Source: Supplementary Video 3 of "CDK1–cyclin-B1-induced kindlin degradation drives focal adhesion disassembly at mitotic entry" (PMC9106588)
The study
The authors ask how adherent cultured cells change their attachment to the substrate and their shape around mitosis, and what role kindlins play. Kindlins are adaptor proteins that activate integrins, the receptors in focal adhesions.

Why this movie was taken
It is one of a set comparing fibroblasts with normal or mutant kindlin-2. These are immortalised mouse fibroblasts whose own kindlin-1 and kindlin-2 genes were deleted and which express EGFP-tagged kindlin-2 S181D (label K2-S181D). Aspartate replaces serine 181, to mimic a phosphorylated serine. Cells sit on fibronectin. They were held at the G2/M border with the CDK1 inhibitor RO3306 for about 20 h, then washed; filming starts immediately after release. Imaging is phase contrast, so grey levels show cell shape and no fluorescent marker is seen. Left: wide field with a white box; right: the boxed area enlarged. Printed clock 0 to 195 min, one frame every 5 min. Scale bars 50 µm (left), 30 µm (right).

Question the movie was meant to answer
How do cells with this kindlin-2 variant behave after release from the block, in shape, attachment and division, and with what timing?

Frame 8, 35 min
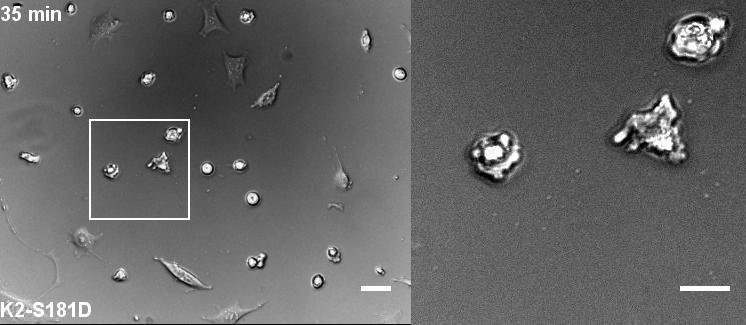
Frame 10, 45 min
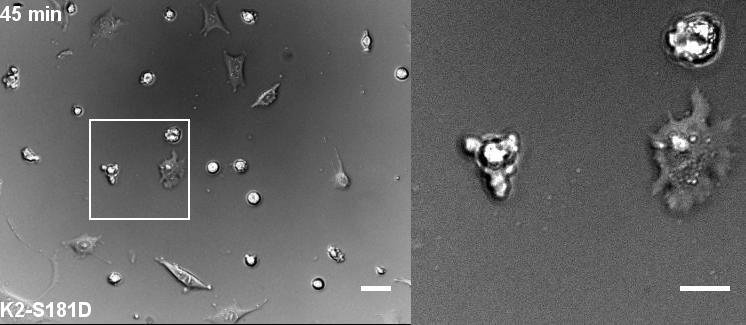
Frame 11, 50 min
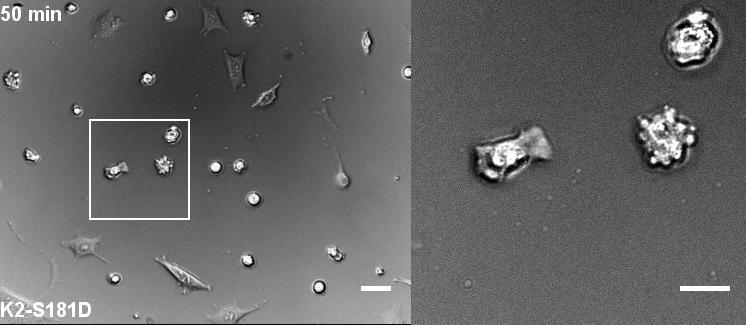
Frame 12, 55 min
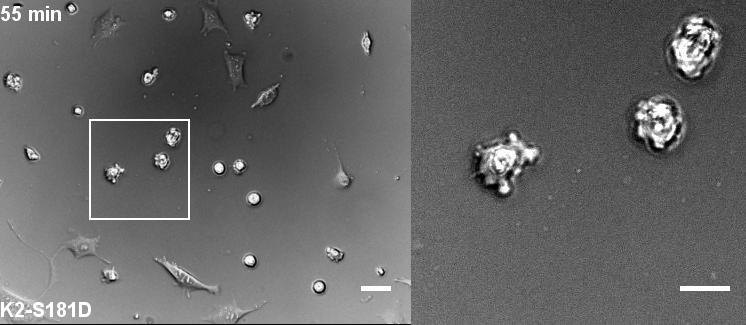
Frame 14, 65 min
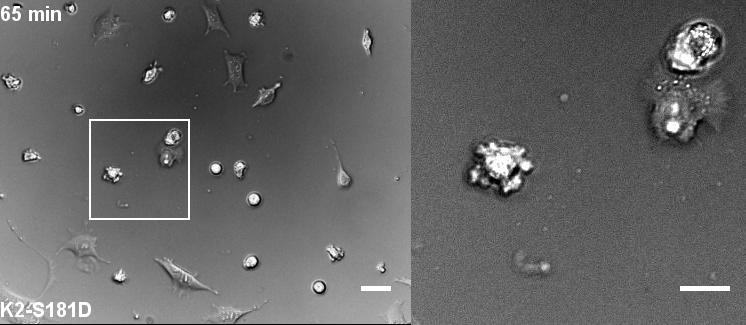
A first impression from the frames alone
Repeated spread-and-collapse cycles end in stable spreading without any division. The frames show this cell flattening at about 45, 70, 100 and 125-130 min. It contracts after each flat phase, then stays spread from about 145 min. Intervals of roughly 25-30 min, with full flattening or collapse in as little as 5 min, suggest switching between two states rather than slow adhesion loss. Inference: protrusion with integrin engagement competes with actomyosin contraction, perhaps through a Rho/Rac feedback. This would make K2-S181D a defect in holding on rather than in starting to spread. A true rhythm is unproven, because there are only four intervals or fewer in one cell.

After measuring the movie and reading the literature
One weakly attached cell spreads and collapses repeatedly
One fibroblast with an unstable form of the adhesion protein kindlin-2 flattened and collapsed about four times before staying flat without visibly dividing, but no other tracked cell did this, so it is one cell's history and not a shown property of the mutant.

What cannot be tested comes first: this is phase contrast at 5-min steps, with no marker for adhesion, myosin, kindlin or DNA, so the cause of the collapses is inference. The test that could be run, whether sister cells do the same, came out against a general mutant behaviour: 1 of 23 usable S181D tracks, the boxed cell itself, has two or more flat dips, against 0 of 30 wild-type, 0 of 49 5SA (two films) and 0 of 19 SWAP tracks. The detector finds only 2 of that cell's 4 flat phases, so it may miss weaker cases.

The observation itself is real. The right-hand boxed cell flattens at 45, 65-70, 100 and 125-130 min, contracts after each phase, and stays spread from 145 min. Internal texture dips in all 4 phases; area falls, for example, from 3,383 to 1,698 µm2 between 70 and 75 min, the first value imperfect because a neighbour touches. Frames are not repeated and the wide-field panel agrees. No cleavage is seen, but nuclei cannot be counted.

Two readings fall. A rhythm is not shown: three intervals of 22-33 min, p=0.12 and 0.067. Two fixed states are not shown: contracted area rises from about 1,300 to 2,170 µm2 over the collapses, although it began at 1,935 and fell in the first 15 min.

For this one cell the best explanation is repeated failed spreading with weak adhesion, then success (about 50%). The paper shows that the mutant protein is unstable and that its fibroblasts have few focal adhesions, none 5 min after release. Against it, the other S181D cells mostly bleb, elongate or spread once; two of four followed positions spread late and one retracted after elongating. A wild-type daughter also retracts and stays compact, so retraction as such is not special. Failed mitosis is a rival, since kindlin-null cells fail cytokinesis after this release, but this cell is nearly round for only about 10 min. Stress and chance variation between cells remain open.

The paper's text, Fig. 4, Fig. 6 and Extended Data Fig. 4 plot rounding, duration and adhesions, not repeated spreading. Its S181D montage follows a different course, so the boxed cell illustrates the stated result poorly. The nearest known result I opened is the same laboratory's talin-null fibroblasts, whose lamella spreads and collapses. What remains new is repetition and eventual holding, in one cell: a lead, not a finding about S181D.

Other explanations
1. Mitotic slippage or failed cytokinesis with unstable respreading, about 15%. For: S181D spindle defects, polyploidy and long M phase; K1/K2-null fibroblasts fail cytokinesis after release. Against: this cell is nearly round for only about 10 min (55-60 min) and flat at 45 min. Untested: no DNA marker.
2. Stress, drug or wash damage, pre-apoptotic blebbing, about 15%. For: about 13% of S181D cells caspase-positive at 3 h (Fig. 4i); many cells bleb. Against: the cell ends well spread.
3. True contractility oscillator (Rho/Rac or calcium), about 8%. For: intervals of 22-33 min. Against: 3 intervals, p=0.12 and 0.067, drifting baseline, 1 cell.
4. Ordinary individual variation unrelated to S181D, about 12%. For: 1/23 against 0/30; 5 of 30 WT tracks have one texture dip (cause of these not checked) and one boxed WT daughter retracts and stays compact. Against: no WT track has two dips.
Contact with the upper neighbour: touches or nears it at 65-70 and 100 min, not at 45 or 125-130 (2 of 4). Focus, splicing or segmentation artefact: excluded.

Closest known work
PMC4749545 (opened, passages; same laboratory): nearest. Mn2+-treated talin-null fibroblasts, which keep kindlin, form a circumferential lamella on fibronectin that detaches and collapses (Video 1; 37% spread isotropically); kindlin-null cells rarely do. Same: fibroblasts on fibronectin that start but cannot hold a spread. Differs: talin loss, Mn2+, fresh seeding; no repeats or recovery in the passages read. What is left as new: repetition (about 4 times) and final stable spreading, in 1 cell with phosphomimetic kindlin-2. PMC10104879 (opened, passages): mitotic HeLa cells bind matrix but cannot strengthen adhesion; force data, no cycles. Not opened, abstracts only: PMC7380942 (Rac1/Rho oscillations at the cell front), PMC5436877 (model of lamellipod-adhesion feedback with protrusion and retraction), PMC6310885 (fast and slow phases of fibroblast spreading).

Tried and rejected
A check gave no output. First automatic wide-field tracking kept 4-8 tracks per movie and missed the boxed cell, so its negative was discarded; its two single hits (5SA 5 min, SWAP 60 min) did not recur as repeated dips in a check. A check replaced it: it finds the boxed cell but only 2 of its 4 flat phases; 4 of its 5 multi-dip hits across movies were rejected by eye as lost tracks or background. Wide-field area merged with the neighbour and is not used. Periodicity was tested twice and not significant. A steady rise of contracted area fails if the first 15 min are included.

